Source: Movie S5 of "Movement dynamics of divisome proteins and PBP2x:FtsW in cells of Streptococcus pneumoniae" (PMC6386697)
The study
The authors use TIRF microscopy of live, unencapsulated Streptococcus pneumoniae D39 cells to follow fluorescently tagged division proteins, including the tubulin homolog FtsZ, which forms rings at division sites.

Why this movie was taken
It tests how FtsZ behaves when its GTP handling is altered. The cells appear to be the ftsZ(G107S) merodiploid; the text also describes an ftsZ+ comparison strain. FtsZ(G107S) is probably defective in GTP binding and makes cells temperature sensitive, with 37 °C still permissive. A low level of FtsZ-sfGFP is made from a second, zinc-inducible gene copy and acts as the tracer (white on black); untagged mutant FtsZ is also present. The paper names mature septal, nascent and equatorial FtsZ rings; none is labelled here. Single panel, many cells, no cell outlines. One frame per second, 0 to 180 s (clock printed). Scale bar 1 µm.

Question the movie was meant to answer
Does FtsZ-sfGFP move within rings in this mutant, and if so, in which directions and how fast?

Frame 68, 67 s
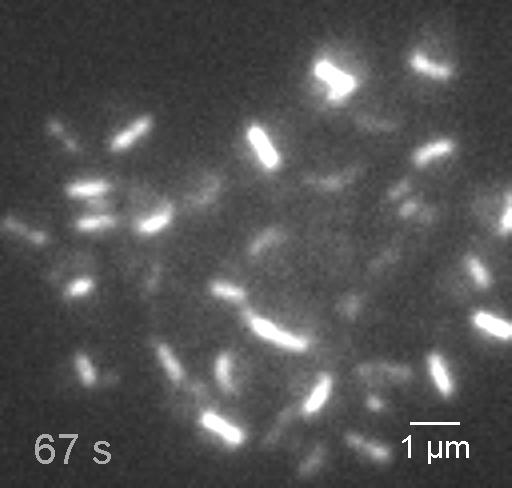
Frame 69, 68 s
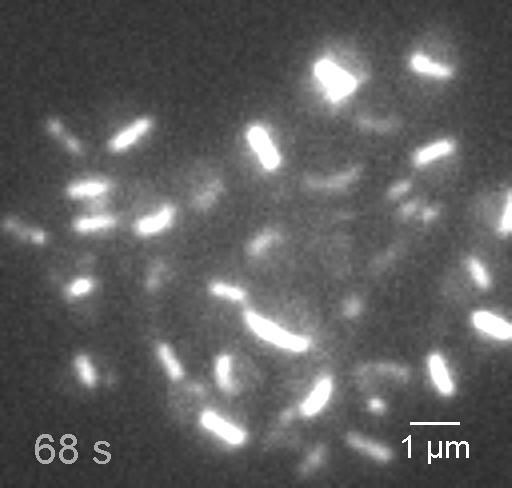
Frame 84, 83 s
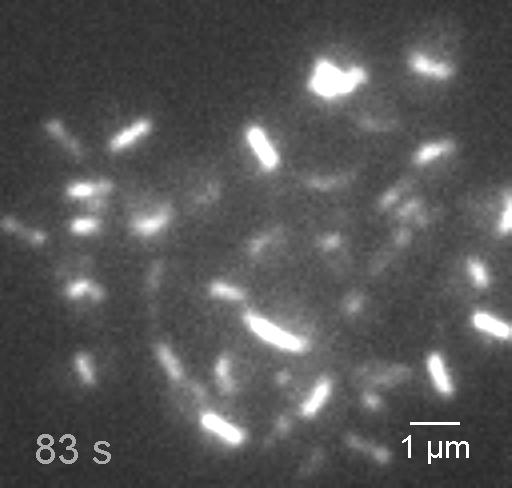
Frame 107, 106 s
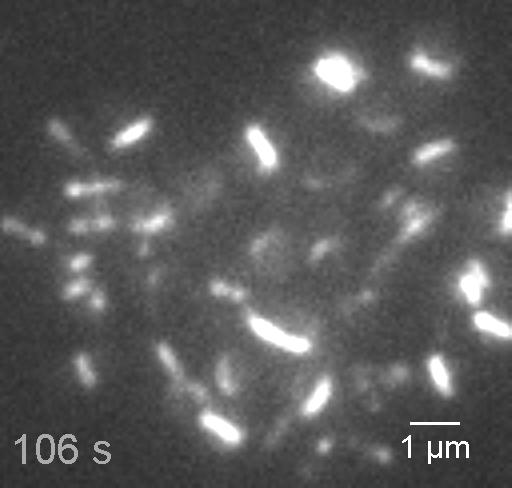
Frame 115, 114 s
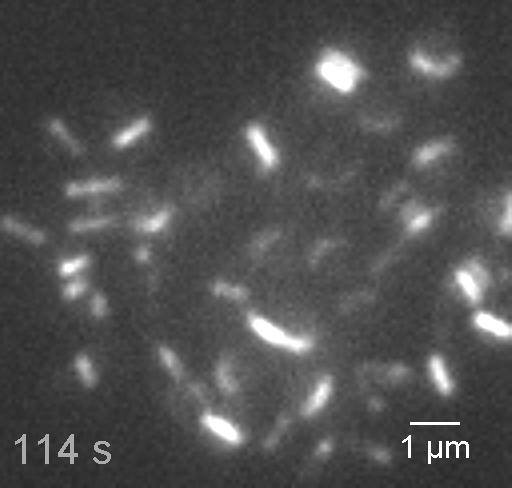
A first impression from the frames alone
Faint FtsZ 'rung' joins two parallel division planes. Frames: from about 56-62 s to 114 s a weak signal lies between the two parallel bands, near one position along their length, while both bands brighten, shrink and refill. Plain blur between two bars should track the brightest stretches of both, but the bars are brightest at their outer ends at 77-93 s and the link lies further in. Inference: FtsZ filaments may bridge neighbouring planes, as if one ring were splitting into two or passing filaments to the next. Alternatives: the side wall of a tilted ring, or overlapping blur. The notes treat the two planes as separate.

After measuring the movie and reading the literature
The faint "rung" is a fading middle ring
In the one cell examined, the weak glow between two bright division bands is real, but it is best read as the fading old division ring between two new ones, which is the usual three-ring pattern of this bacterium, and not as a bridge joining the bands.

Streptococcus pneumoniae prepares its next two division sites while the current one is still closing. New FtsZ rings form beside the old septal ring and move outward, so later cells carry three parallel rings. The first reader saw two bright bands with a weak patch between them and asked whether FtsZ bridges the two planes.

First, the limits. This is one cell. There is no outline or septum marker, and the video is display-scaled, so "residual septal ring" is an inference from position, shape and history.

The patch is real. Extending the blur of both bands into the gap leaves 61 grey levels unexplained at 55-64 s and 28 at 94-115 s, against 0.6 for a synthetic empty gap. It also stays at x=95-98 while the bright stretches of the bars move.

A bridge does not explain it. The patch is present from the first frames, when it is the brightest plane in the central columns, and fades in place while the outer planes fill and show moving tracks. Fitted directly, a third parallel band beats a bar-to-bar rung in 9 of 9 time windows (rms 1.8 vs 10.7 at 0-19 s; 1.6 vs 4.0 at 77-93 s). Up to 94 s its width along the cell is that of one ring, about half that of a simulated rung.

Some measurements pull the other way. By 94-115 s the margin is small (1.5 vs 2.0), and a mixed fit allows a rung of about 13 grey levels with almost no better fit. At 65-76 s there is no raw local peak. Intensity correlates with the product of the bars (r=0.82), though blur confounds this. The middle band is not clearly shorter than both outer ones in every window.

Movie S1, FtsZ-sfGFP without the mutation, gives a cleaner case: in one triplet, the middle band beats a rung in 8 of 8 windows, is shorter than both neighbours, and fades over nine minutes. EzrA in Movie S6 shows at least two triplets by eye.

The source paper describes three parallel rings and residual septal rings, shows them in Figs 1 and 2, and maps the midcell-to-equator shift in Figs S4 and S14. PMC8687745 says septal FtsZ disappears before septation ends. Why this ring fades is untested: its drop to 0.26 exceeds that of four hand-picked rings (0.47-0.79), but bleaching, focus and the large fluctuations of Fig. S7 are not excluded. The feature was well spotted and has an ordinary, published explanation.

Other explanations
1. FtsZ bridge as the whole signal (about 2%): fits worse in 9 of 9 windows, and the signal precedes the filled bars. For: at 94-115 s it fits nearly as well (rms 2.0 vs 1.5).
2. Weak diffuse or bridging light on top of a middle ring, late only (about 5%): the mixed fit assigns 12-13 grey levels at 77-115 s, but the gain in rms is 0.04-0.06, and imperfect Gaussian tails or cytoplasmic FtsZ would give the same.
3. Bar blur alone (<1%): prediction falls 28-61 grey levels short. For: r=0.82 with the product of the bars; blur does supply much of the mid-gap grey level.
4. Side wall of one tilted ring (about 1%): the signal is central, not at an end, and as narrow along the axis as a band.
5. A ring of another, overlapping cell or out-of-focus haze (about 1-2%): no outline to exclude it; the midway position and the matching S1 triplet argue against it.

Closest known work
PMC6386697 (source, opened): same three-ring pattern with a residual middle ring. Difference: the triplets it explains in Figs 1-2 are wild type; this is one ftsZ(G107S) cell with tracer FtsZ-sfGFP. PMC8687745 (passages opened): septal FtsZ decreases and disappears before septation is complete while FtsZ in MapZ rings increases; a general statement, not about the mutant. The S. mutans streaming paper (ref. 33 of the source) was not opened; known only through the source (about 7% of cells stream). Left as new: nothing beyond one more example, in the mutant strain.

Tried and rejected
Correlation with the bars' product (r=0.82) not used as decisive, because mid-gap pixels contain bar blur and all three decline together; reported as against. Bleaching comparison kept only as suggestive: hand-placed boxes, some saturated, a fifth box fell below background and was excluded. Shortness of the middle band as proof of a narrowed septum dropped for this cell, since it fails at 0-19 s and is marginal against the top bar at 94-115 s. Other triplets in the main movie were not scored: two attempts at crops were misplaced. First view was centred too low; first script failed on import.

